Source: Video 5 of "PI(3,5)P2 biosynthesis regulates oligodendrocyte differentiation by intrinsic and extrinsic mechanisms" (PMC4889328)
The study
The authors disturb, in mice and in cultured cells, the enzyme complex (FIG4, PIKFYVE, VAC14) that makes the signalling lipid PI(3,5)P2 on membranes of the late endosome/lysosome compartment, and examine oligodendrocytes, the cells that make myelin in the central nervous system.

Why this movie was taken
It follows living mutant cells over days, alongside work on fixed and stained cells. Primary oligodendrocyte precursors/oligodendrocytes from Fig4-/- (null) mouse pups were purified by immunopanning and, for live imaging, switched to differentiation medium (thyroid hormone T3, no growth factors). Single panel, phase contrast, 20x objective, IncuCyte ZOOM in an incubator; no fluorescent marker, so grey levels report no specific molecule. No control cells are shown in this file. One image every 2 h; the printed clock runs from day 0, 0:00 to day 2, 10:00 (58 h). Scale bar 60 µm; printed field 0.31 x 0.21 mm.

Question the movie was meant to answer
What, if anything, changes in the shape of these cells and inside their cell bodies, and over what time scale?

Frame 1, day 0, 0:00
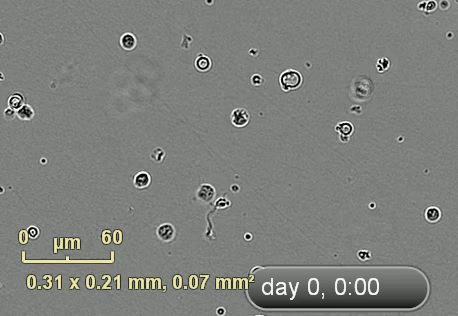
These are oligodendrocyte-lineage cells purified from Fig4-null mouse pups and given T3 without growth factors, which normally makes precursors stop dividing, extend branching processes and eventually spread myelin-like membrane. That growth depends on membrane traffic through late endosomes and lysosomes. There, PIKFYVE, scaffolded by VAC14 and supported by FIG4, makes PI(3,5)P2, a lipid needed for lysosomes to shed membrane, divide and regulate their ion content. In other cell types, losing FIG4 lowers PI(3,5)P2 and late endosomes/lysosomes swell into fluid-filled vacuoles. The movie asks whether differentiating mutant cells do this, when, and whether they still build processes.

At the start most cells are still round and almost process-free, about 10-13 µm across with bright phase edges, as expected of cells recently detached and replated and only weakly spread. One small cell already has a thin process roughly 25 µm long, so at least some attachment and outgrowth has begun. Many cell bodies look dark and granular; a few show a ring with a paler centre, but in a rounded cell this could be lens-like refraction as easily as a vacuole, so I would not call vacuolation yet. The scattered bodies under about 6 µm are probably debris or dying cells left from purification.

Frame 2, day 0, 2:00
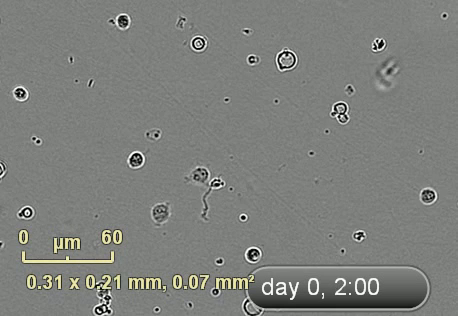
A few cells are starting to attach and spread, while most have not. Beside the process-bearing cell, its round neighbour and another cell nearby have lost much of their bright phase edge, which means they are thinner. The neighbour has pushed out a short projection of about 4-5 µm on its far side, and the other cell has an uneven, slightly wider margin. This probably reflects integrin-based adhesion and actin-driven protrusion, the usual first step before microtubules stabilise a process. The existing process is still about 25 µm long, so it neither grew nor retracted measurably.

Adhesion is still weak elsewhere: one dark round cell and the bright-ringed member of a touching pair have gone, probably having floated off, while the ringed cell's darker partner stays in place. The common displacement of the remaining cells is a field shift, not migration.

The flattened bodies now show dark granules and small ringed spots, but flattening alone would reveal organelles and nucleoli, so I see no clear vacuolation yet.

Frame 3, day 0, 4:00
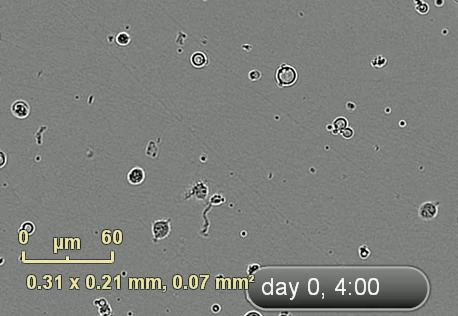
The cells that had begun to attach are now breaking their round symmetry and starting to form processes. The neighbour of the process-bearing cell has extended its projection from about 5 to 8 µm, on the same side as before, while its body has become narrower and more ragged. The other flattened cell has drawn out two short tips at opposite ends, where its margin was already uneven. Persistence at these sites suggests that adhesions there are holding, with actin, and probably microtubules later, building on them. Two opposed tips resemble the bipolar shape of early precursors, but shape alone cannot stage a cell.

Attachment is spreading: a third cell, some distance away, has lost much of its bright edge and gained a small tip. Several others remain round, so timing varies widely. The oldest process is still about 25 µm.

Loss of FIG4 has therefore not blocked the first outgrowth. Cell bodies show dark granules, some at the margin, but no clear, enlarging vacuole.

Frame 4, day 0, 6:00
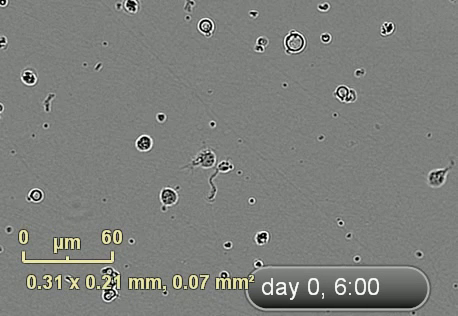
The mutant cells are sorting into those whose processes hold and those whose early protrusions fail. The neighbour of the process-bearing cell has lengthened its projection from about 8 to about 15 µm, with a thick base and very fine threads at its tip. Its body has also become fuller, so the growth was not paid for by thinning. The fine threads are probably filopodia exploring ahead, with microtubules and delivered membrane consolidating the shaft behind. The distant third cell has become teardrop-shaped, its tip now a process of about 8-9 µm.

The two-tipped cell has instead rounded up and regained its bright edge, leaving small dark beads where the tips were. My earlier reading that its adhesions were holding was therefore wrong. A thin, flat body further away is replaced by a small dark one, perhaps through collapse or death. The oldest process remains near 25 µm.

A bright spot at the base of the neighbour's process could be a vacuole or simply folded membrane; I see no clear vacuolation yet.

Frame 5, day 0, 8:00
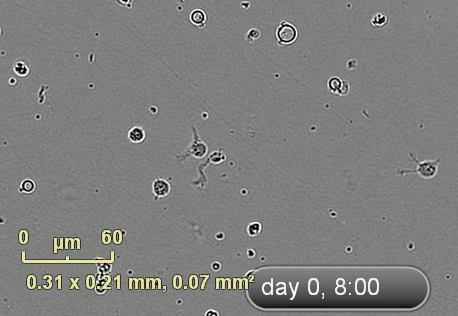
The attached mutant cells are moving from single protrusions to several processes, as normal oligodendrocyte precursors also do early in differentiation. The neighbour of the process-bearing cell has put out a second process of about 12 µm within two hours, while its first has shortened slightly and splayed at the tip. The distant teardrop cell has grown two processes of roughly 11-12 µm on its other side, and its original one is now a short stub. Outgrowth therefore involves trial and retraction, probably with actin exploring and microtubules stabilising selected branches.

The oldest process remains about 22-25 µm long, but its narrow end has opened into a several-fingered fan, a growth-cone-like shape suggesting active actin at the tip. The cell that lost its two tips remains rounded, so attachment is still uneven.

The bright spot at the neighbour's process base is no longer distinct, which favours folded membrane over a lasting vacuole. Cell bodies remain granular without clear vacuolation.

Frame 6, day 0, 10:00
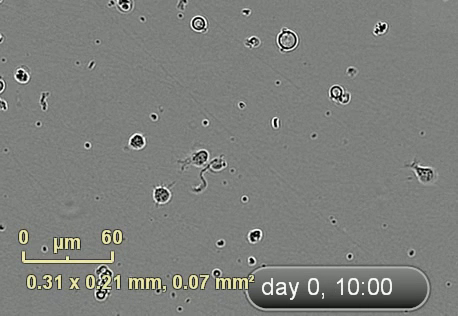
The mutant cells are still remodelling rather than steadily adding processes: several branches present two hours ago have been withdrawn. The neighbour of the process-bearing cell has lost its second process, the one of about 10-12 µm that had appeared within the previous two hours, while its first remains on the opposite flank as a ragged, splayed extension of about 11 µm. The newest branch was thus the one that failed. The distant cell has gone from several thin processes to a broader, flatter teardrop with one short, forked end. Withdrawal probably follows loss of tip adhesion or microtubule support. Normal precursors also prune branches, so without controls I cannot attribute this to FIG4 loss.

The oldest process persists at about 25 µm, but its fan has closed into a smoother, curved shaft with a hooked tip, suggesting a consolidated shaft with less tip exploration. The cell that had lost its two tips now bears several short, fine spikes around its margin, probably filopodia as it tries to attach again.

Cell bodies remain granular, with no distinct vacuole that has persisted or enlarged by 10 h.

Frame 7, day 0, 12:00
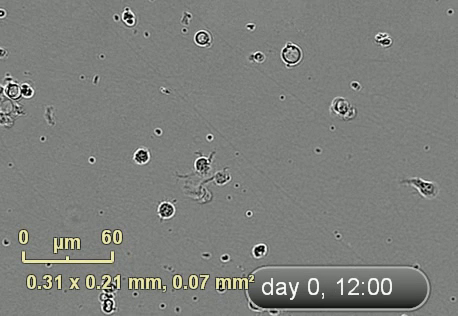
The oldest process is now spreading membrane at its far end instead of lengthening. Its hooked tip has opened within two hours into a thin, streaked sheet roughly 15-20 µm across, on a stalk of about 10 µm, and its cell body has lost its bright phase edge and flattened, so the whole cell is spreading. The smooth shaft at 10 h was therefore not settled, as I had suggested. Broad actin-driven protrusion would fit, probably fed by delivered membrane; it is too early and too local to call myelin-like sheet. Loss of FIG4 has not prevented this expansion.

The neighbour has rounded somewhat, shifted about 5 µm away from the process-bearing cell and put out two processes of about 5-6 µm on its opposite side. Its first process survives as a thin strand of about 12 µm, so the neighbour is adding processes and becoming multipolar. The distant cell has drawn its forked end into one longer taper, while the spiked cell's filopodia have mostly shortened. One cell of a distant pair has lost its sharp ring and appears flatter, probably attaching late.

Cell bodies remain granular, without a clear enlarging vacuole.

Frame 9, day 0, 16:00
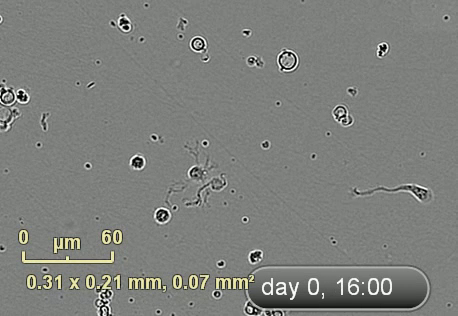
The attached mutant cells have entered a phase of sustained elongation and branching. The distant cell extends its single taper from about 13 µm to about 38 µm, and most of the gain comes in the first two hours. Its forked tip then narrows as the shaft lengthens, which probably reflects microtubules and vesicle-delivered membrane following an actin-rich tip. The neighbour enlarges its body's upper processes to roughly 15 µm with forked ends, while its surviving first process lengthens to about 20-25 µm and curves toward a rounded cell. Loss of FIG4 therefore still permits rapid growth and higher-order branching.

The oldest process has condensed its terminal sheet into a dark, bent shaft with several fine side branches, so that spreading was temporary exploration and not early myelin-like membrane. The flattened cell of the pair has a sharp ring again, so, against my reading at 12 h, it had not stably attached.

The neighbour shows a few pale spots, including one about 2 µm wide at its edge, but these are too small and variable to call vacuoles.

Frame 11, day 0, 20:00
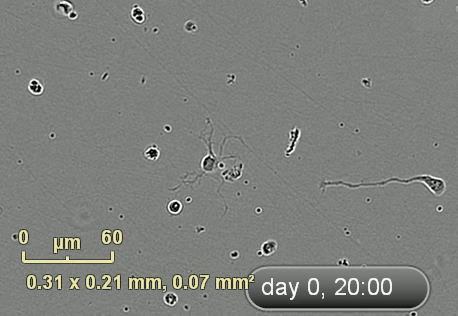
The mutant cells have diverged sharply: two keep building their arbor while the cell with the oldest process breaks down. The distant cell lengthens its taper from about 38 to 67 µm, fastest in the first two hours, with a fine splayed tip, as expected if microtubules and membrane supply follow an actin-rich growth cone. The neighbour extends several branched processes to about 25-30 µm, so FIG4 loss still permits multipolar growth.

The oldest process still branches midway through the interval, but in the next two hours its cell collapses into dark, beaded fragments, probably dying. The fine process now running past the remains seems to arise from the neighbour. Several loosely attached round cells vanish in the same two hours, so a disturbance such as a medium change may have contributed; FIG4 loss cannot be assigned the blame without controls.

The pale spot at the neighbour's edge, noted at 16 h, may have been an attached particle, since a small dark body now sits there. No clear, enlarging vacuole is visible in the surviving cell bodies.

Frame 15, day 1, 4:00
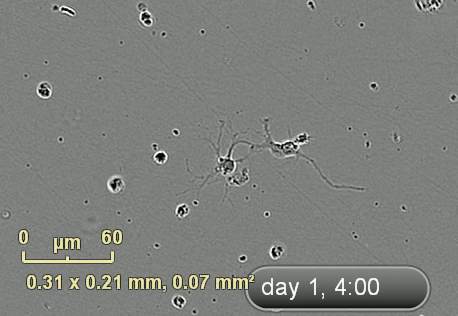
The distant mutant cell spends this interval migrating, which corrects my 20 h reading: its long taper was largely a leading process. The body advances slowly at first, then about 40-50 µm in each of the next two 2 h steps, moving along the shortening leading process and leaving a thin tail. This resembles the locomotion of bipolar oligodendrocyte precursors, probably with actomyosin and microtubule motors pulling the nucleus forward. At an elongated dark body, perhaps a dead cell, it slows, puts out several short branches and begins shortening its tail.

By day 1, 4:00 the multipolar neighbour has thickened its upper processes, and their branches reach the migrant's, so the two arbors overlap or touch. Adhesion or contact signals may have helped stop the migrant, though timing alone cannot prove it.

The neighbour's edge carries a few round, dark-centred bodies of about 2-3 µm. They look just like loose specks lying free on the dish, so attached particles are likelier than fluid-filled vacuoles, which should be pale inside. Paler spots over the migrant coincide with the debris it is touching. FIG4 loss has prevented neither movement nor branching.

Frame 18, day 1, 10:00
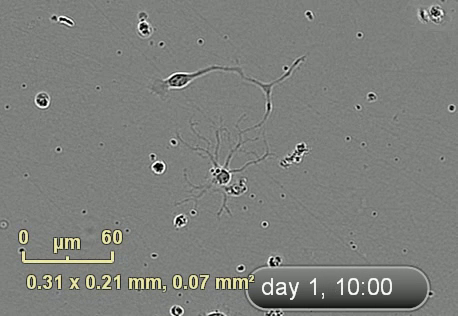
The migrant mutant cell leaves the contact zone and keeps migrating, changing direction as it goes, while its multipolar neighbour stays in place and elaborates its arbor. The migrant's body covers about 25-30 µm in each of the first two 2 h steps, then about 60 µm in the last. By 8:00 it is tripolar; it then follows one process, leaving the fork behind as a long branched trailing process and spreading a thin fan ahead. This probably reflects selection of one actin-rich leading edge, with actomyosin and microtubule motors advancing the nucleus. The old tail withdraws from the dead-looking body.

Contact therefore only delayed the migrant. The debris spots stay behind when it leaves, so they were never inside it.

The neighbour's branches extend, and two or three dark round spots of about 2 µm remain at its body's edge, changing number and arrangement between frames. Their dark centres and loose positions still fit attached particles better than vacuoles.

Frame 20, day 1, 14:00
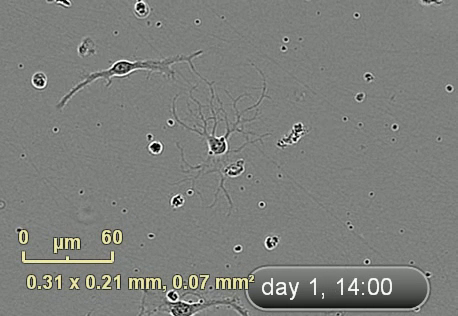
The migrant slows and its leading end changes from a broad fan to a long shaft, while its neighbour continues to extend a finely branched arbor. The migrant's body advances about 13 µm, then about 23 µm per 2 h step, well below its earlier 60 µm. Its leading process reaches about 40 µm by 12:00 and about 50 µm by 14:00, so protrusion outpaces the body, probably through microtubule extension behind an actin-rich tip. The trailing process withdraws and broadens with fine side branches; one prong now meets or overlaps the neighbour's arbor.

A curved strand stays with the neighbour as the migrant leaves, so part of what I called the migrant's trailing process was probably the neighbour's.

The neighbour's body shifts about 8 µm toward its upper processes, away from adjacent debris. The dark spots at its edge again change number and position, which continues to favour attached particles over vacuoles. Small pale spots inside both bodies show no clear enlargement.

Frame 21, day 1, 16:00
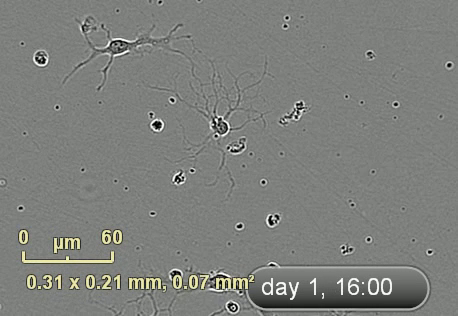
The migrant has nearly stopped and is becoming multipolar, as if its single leading edge had lost dominance. Its body moves only about 3 µm after allowing for field shift, against about 23 µm in the previous 2 h. Its leading process holds its length but no longer outpaces other growth: a short spur on the flank becomes a forked process of about 25 µm, and another of about 20 µm runs toward nearby debris. Actin and microtubules are probably being redistributed among several tips. This could be another pause or the start of stable differentiation; earlier pauses ended in renewed migration.

The neighbour stays in place, and one curved branch swings outward and lengthens from about 35 to 50 µm.

The migrant's trailing process now carries several pale, dark-rimmed spots of about 2-3 µm, possible vacuoles, membrane ruffles or varicosities. The neighbour's body shows a rounded compartment of about 8 µm, most likely its nucleus, beside beaded edge spots. Neither is yet clear vacuolation.

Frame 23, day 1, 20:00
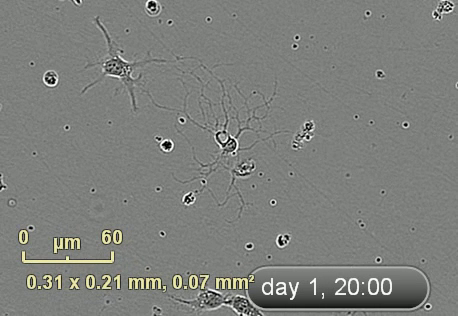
The multipolar neighbour now shows the first convincing large vacuole, appearing within one 2 h step. At 16:00 its body carried a cluster of beaded edge spots of about 2-3 µm. By 18:00 a single clear, dark-rimmed compartment with a lumen of roughly 6 µm sits there, distinct from the probable nucleus beside it. By 20:00 it is slightly larger, a somewhat oval lumen averaging about 6.5 µm. Its suddenness suggests fusion of smaller vesicles plus fluid influx; enlarged lysosomes in FIG4-deficient cells are also phase-lucent and probably swell osmotically (PMC10328317). Phase contrast cannot identify the organelle or exclude a fluid-filled surface bleb. The beaded cluster disappears where the vacuole forms, so some spots may have been precursors, but one dark spot stays outside, as an attached particle would.

Its branched arbor persists and one branch lengthens toward the migrant, so vacuolation has not yet caused process loss.

The migrant moves about 7 µm, then about 2 µm, while its body broadens and becomes more multipolar. Its small pale spots could be early vacuoles or engulfed debris. Near the field's edge, one cell body at 18:00 has become two by 20:00, about 22 µm apart and joined by a short bridge, probably a division.

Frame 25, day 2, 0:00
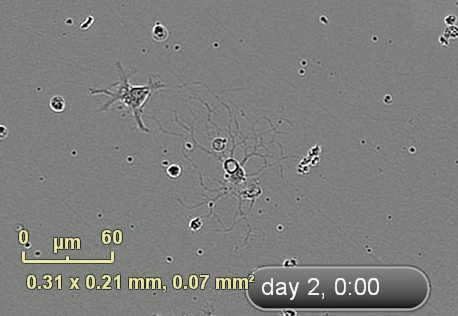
The neighbour's vacuole persists for a further 4 h and seems to have reached a temporary plateau. Its lumen stays at about 6-7 µm but rounds from an oval to nearly a circle, as expected if fluid pressure tenses its membrane. Rapid appearance followed by little net growth fits a burst of fusion and swelling, then a balance of fluid and membrane exchange. The cell hardly moves and keeps its wide arbor, though the proximal upper processes look fainter, through thinning or focus. A granular round body of about 9 µm appears among these branches by 0:00; settled debris or a loose cell is likelier than a second vacuole.

The migrant keeps remodelling: its long outward process of about 30 µm becomes a short, ragged cluster by 22:00, then a process of about 20 µm. Its body stays nearly still, then moves about 9 µm toward the neighbour and becomes triangular, probably through a shifting balance of adhesion and actomyosin pull. It still shows no comparable vacuole, so onset differs between mutant cells.

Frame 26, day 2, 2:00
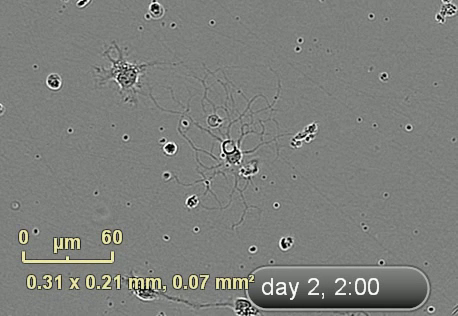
The migrant is giving up its few polarised processes and spreading radially around a nearly stationary body, while the neighbour's vacuole stays on its plateau. In 2 h the migrant's body shifts only a few micrometres after field shift, changes from triangular to rounder, and replaces its stout process with a short remnant amid a fringe of fine processes. This probably reflects loss of traction at one edge, with actin protrusion shared around the margin. A rounded, spotted compartment, likely its nucleus, is clearer beside a growing cluster of pale, rimmed spots of about 1.5-3 µm: about 14 are countable now, against about 5 two hours earlier. They could be early vacuoles, other organelles exposed as the cell flattens, or ruffles, and none approaches the neighbour's vacuole in size.

The neighbour's vacuole still has a lumen of about 6-7 µm beside the probable nucleus. Its branches, faint at 0:00, are crisp again, so focus explains that better than thinning; the arbor has survived at least 8 h of visible vacuolation. The two cells that probably arose by division before 20:00 are back in view after a field shift. They are now nearly 70 µm apart, joined by a long thin process, and both bodies look granular with pale spots.

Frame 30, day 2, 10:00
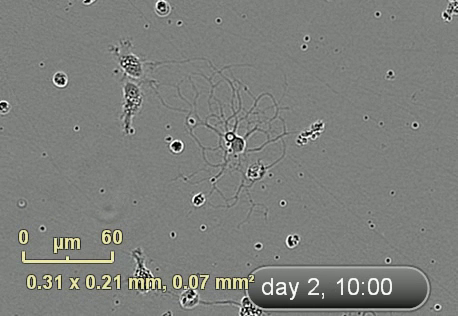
The migrant mutant cell divides, while the neighbour's vacuole shrinks. The migrant stays radial and fills with small pale, dark-rimmed spots, about 19 countable at 6:00 against about 14 at 2:00. By 8:00 two touching bodies, each about half as large, occupy its place; by 10:00 their centres are about 21 µm apart and the lower has a tapering process. This fits mitosis and cytokinesis, with actin-driven respreading, although no mitotic figure was caught. This was therefore a proliferative precursor, not a cell entering stable differentiation, and its compact radial shape probably preceded division. Both daughters inherit pale spots, which could be small swollen endosomes/lysosomes or ordinary organelles. A second cell below probably also divides after 8:00, but it is partly hidden.

The neighbour's vacuole lumen falls from about 6.5 µm to about 5.8 µm by 4:00 and 3.5 µm by 6:00, then holds at 3.5-4 µm. If spherical, it lost over 70% of its volume in one 2 h step. Fluid loss, fission or fusion with the plasma membrane could do this. PI(3,5)P2 is reduced in Fig4-null fibroblasts (PMC3107197), and any residue may allow such turnover; in macrophage-like cells, lysosomes enlarged by PIKFYVE inhibition shrink within hours once the inhibitor is removed (PMC8610251). The arbor persists at 58 h, so vacuolation is sudden, partly reversible and compatible with branching here.

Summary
FIG4 supports PIKFYVE and VAC14 in making PI(3,5)P2, which lets late endosomes/lysosomes shed membrane and regulate ions and fluid. The mutant cells start mostly round. Over the first 8 h a few attach and form processes by trial and retraction, probably through actin exploration and microtubule stabilisation. By day 0, 20:00 one early cell has broken down, one is multipolar and one has a 67 µm leading process. The latter migrates until about day 1, 14:00, then becomes multipolar, later radial and filled with small pale spots, and has apparently divided by day 2, 8:00; cells at the field's edge probably divide too. The multipolar cell stays put and builds a wide arbor. A single clear vacuole with a lumen of about 6 µm is present in it by day 1, 18:00, at a site that had beaded spots 2 h earlier; earlier dark edge spots look more like attached particles. It plateaus at about 6.5 µm, then shrinks to 3.5-4 µm, mostly between day 2, 4:00 and 6:00. Fusion plus fluid influx would explain its onset, with later fluid loss or fission, but phase contrast cannot identify the organelle.

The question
The movie answers it partly. Shape changes over hours to days: round at day 0, 0:00, several processes at 8:00, a broad arbor by day 1, 16:00 and a denser one at day 2, 10:00. Inside one cell body, a large vacuole appears between day 1, 16:00 and 18:00, after about 40 h, persists for at least 16 h and partly shrinks. Process growth continues alongside it, so vacuolation need not prevent branching. In the migrating cell, countable pale spots of about 1.5-3 µm rise from about 5 to about 19 between day 2, 0:00 and 6:00; whether these are small vacuoles or organelles exposed by flattening stays open. With one convincing large vacuole, no organelle marker and no controls, the movie cannot give a frequency or show that FIG4 loss causes it.

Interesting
1. The stationary, branched cell forms one large vacuole, whereas the migrating cell accumulates many small pale spots and then divides. Maturation may raise membrane traffic and so demand for PI(3,5)P2, or division may share out swollen vesicles before they fuse. Confidence is low, with one cell of each kind. Track many mutant and control cells, then stain for PDGFRA, MBP and LAMP1.

2. The vacuole shrinks without visible loss of the arbor, with most of the loss in one 2 h step. Residual PI(3,5)P2 might permit fission, or fluid might leave by ion transport or exocytosis. I am fairly sure of the shrinkage, unsure of the mechanism. Image LAMP1 and a fluid-phase dye every few minutes, with and without PIKFYVE inhibition.

3. By day 2, 10:00 the vacuolated cell's branches curve into apparently closed loops, absent at day 0, 20:00. Branches might adhere, fuse or merely cross; loops could also precede membrane sheets or be normal. The pattern is clear, its meaning uncertain. Use membrane-labelled super-resolution imaging, photobleaching across junctions, MBP staining and wild-type controls.

